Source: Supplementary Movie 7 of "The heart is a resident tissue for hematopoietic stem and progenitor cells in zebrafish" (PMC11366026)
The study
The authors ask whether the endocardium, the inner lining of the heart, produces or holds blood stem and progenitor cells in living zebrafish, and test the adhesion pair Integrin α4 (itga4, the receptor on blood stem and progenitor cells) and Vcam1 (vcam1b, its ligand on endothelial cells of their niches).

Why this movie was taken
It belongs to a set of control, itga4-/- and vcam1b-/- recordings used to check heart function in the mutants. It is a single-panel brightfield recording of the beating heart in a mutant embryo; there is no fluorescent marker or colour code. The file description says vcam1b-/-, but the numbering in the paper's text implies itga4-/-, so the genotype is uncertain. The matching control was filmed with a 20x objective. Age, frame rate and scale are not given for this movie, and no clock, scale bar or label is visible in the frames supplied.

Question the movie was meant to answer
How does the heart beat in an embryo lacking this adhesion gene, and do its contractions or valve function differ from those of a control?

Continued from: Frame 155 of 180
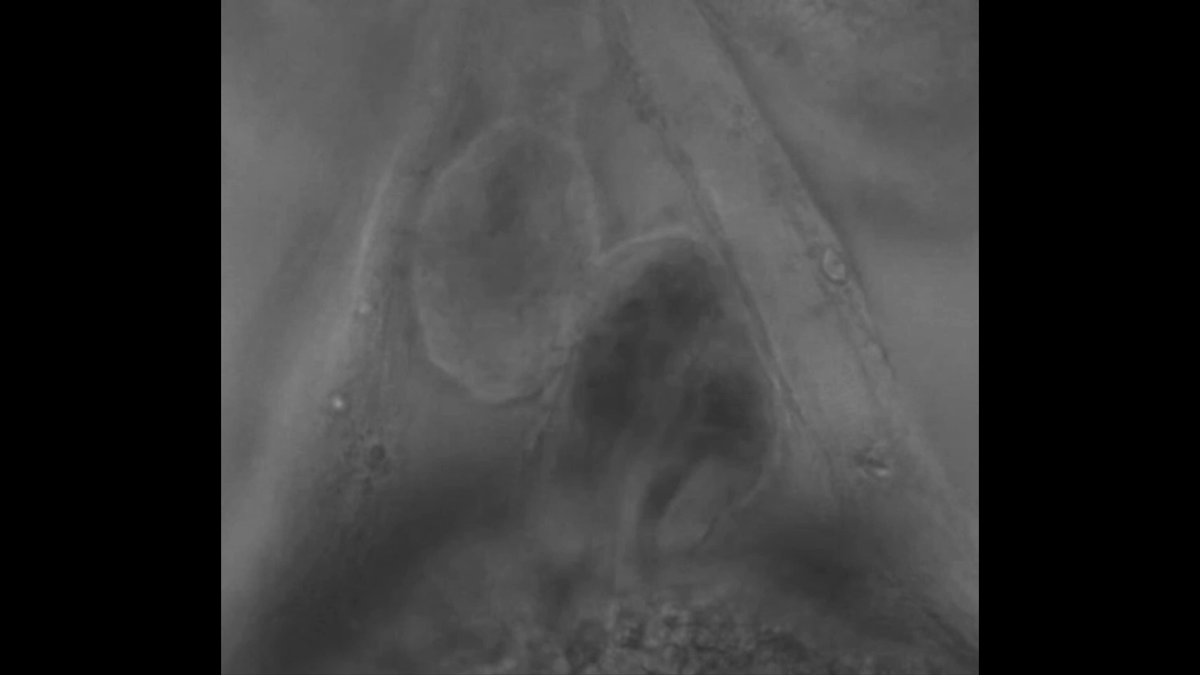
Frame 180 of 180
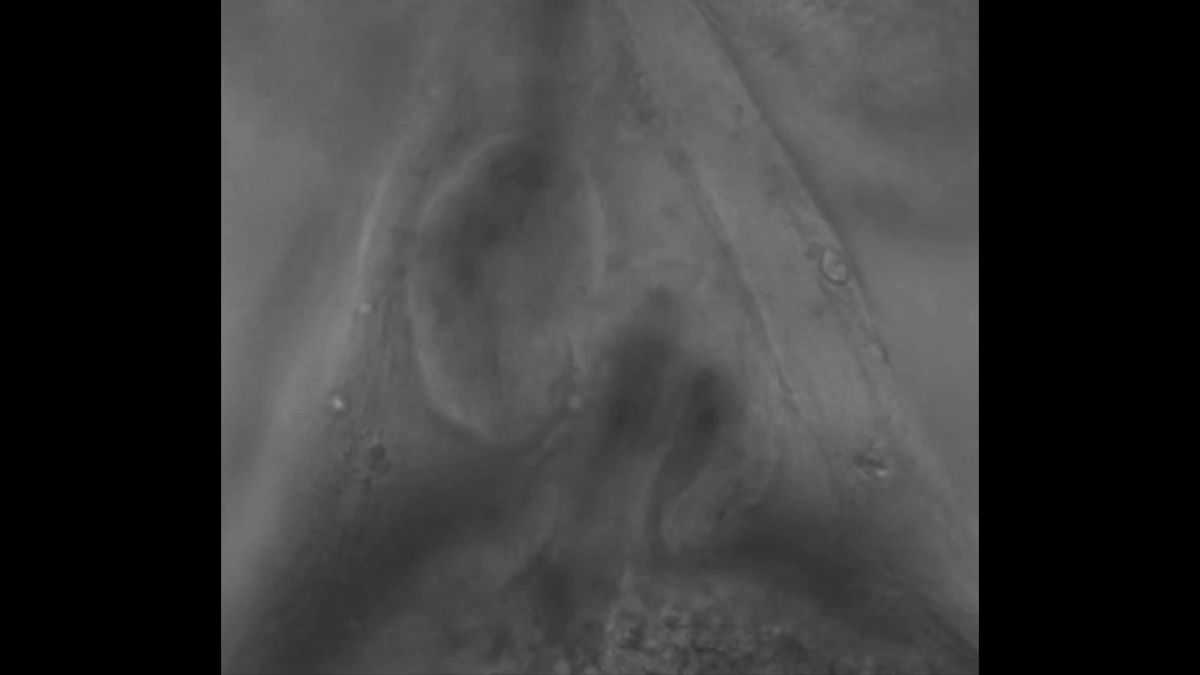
The mutant heart ends the recording with its pump sequence intact, caught earlier in the cycle than before, in mid-ejection. The ventricular wall is still drawing in, and red cells line its outer side and crowd its head end, where a dark column leads into the presumed outflow tract. Meanwhile the atrium, emptied one frame earlier, refills in two streams around the pale inflow fold.

During the preceding atrial squeeze, small refractile bodies line the junction. They reappear in the same places beat after beat, so they are probably cells of the canal wall or cushions and not passing blood. As the ventricle ejects, a thin pale strip remains there, and no dark stream reaches the atrium. The strip has returned in ejection after ejection, as a closing cushion or leaflet would, although its edges are too poorly resolved to show closure.

The rhythm has held at about 3.7 frames per beat to the end, with no missed beat.

Sustained, coordinated pumping argues against severe heart failure in this embryo. Subtle leakage, mild weakness and any difference from control remain unresolved.

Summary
This two-chambered mutant heart pumps as an alternating series. Venous blood fills the atrium (frames 1-2), atrial contraction drives it into the ventricle (frame 3), and the ventricle ejects toward the head as the atrium refills (frames 4-5). Red cells provide the contrast that makes this transfer visible. A conducted impulse probably sets the order: the inflow end clears of blood first (frames 2 and 32), consistent with pacemaking at the junction of sinus venosus and atrium, known from other zebrafish work [PMC3473062].

The cycle recurs through frame 180 every 3.74 frames, about 48 beats, if no whole beat is hidden between frames. No beat is missed: each atrial emptying is followed by ventricular filling and ejection. Atrial emptying is quick, ejection takes about two fifths of the cycle, and atrial refilling takes most of the cycle. Frames 5, 35, 65, 95, 125 and 155 all fall after ejection, while the atrium refills, and frames 4 and 180 show nearly the same ejection, without progressive dilation or blood retention. Beats per minute cannot be given because the frame rate is unknown.

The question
This movie answers the question partly. The heart beats rhythmically, atrium before ventricle, and moves blood forward (frames 2-5, repeated through 180). Gross failure of contraction or conduction is therefore unlikely in this embryo. Sampling falls at different points of successive beats, so together the frames cover the whole cycle. Forward transfer darkens the pale zone between the chambers (frames 32 and 62), but this zone does not darken again during ejection (frames 4, 97, 180), when a pale strip lies across it. That argues against severe regurgitation in every beat. Faint, cell-poor or occasional leaks could be missed, leaflets are not clearly resolved, and some reversed flow is normal before valves form [PMC2773122].

Against the companion brightfield movies, the order of events is the same: Supplementary Movies 6 and 8 also show atrial emptying, ventricular filling and then ejection, regularly, about 40 and 45 beats in similar numbers of frames. The file described as the brightfield control (Movie 5) is instead a fluorescent time series, so the descriptions seem to lag the files by one. On that reading this embryo is probably itga4-/- and Movie 6 the control. Frame rates are unknown and there is one embryo per movie, so a difference in rate or strength cannot be judged.

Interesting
Red cells are unevenly distributed in the ejecting ventricle, crowding its outer side and head end in beat after beat (frames 4, 26, 139, 180). Different endocardial regions may therefore meet blood cells at different rates and shear. I am fairly sure of the pattern, less of its meaning; focus or cushion tissue on the canal side could contribute. High-speed light-sheet imaging of labelled red cells and endocardium in mutants and siblings would test it.

The ventricle stays nearly free of dense blood until the atrium squeezes (frame 125), then fills in about a fifth of a cycle. The probable control does the same, so this is not evidently a mutant effect. Filling may depend strongly on atrial contraction. I am fairly sure of the sequence; faster imaging and optogenetic atrial silencing would test dependence.

Blood refills the atrium in two streams around a pale fold (frames 4 and 180), which disappears when the inflow end clears (frames 2 and 32). These could be separate venous inputs or one flow split by folded inflow wall. I am confident of the streams but not their origin; tracing cells in a vessel-reporter line would distinguish these.

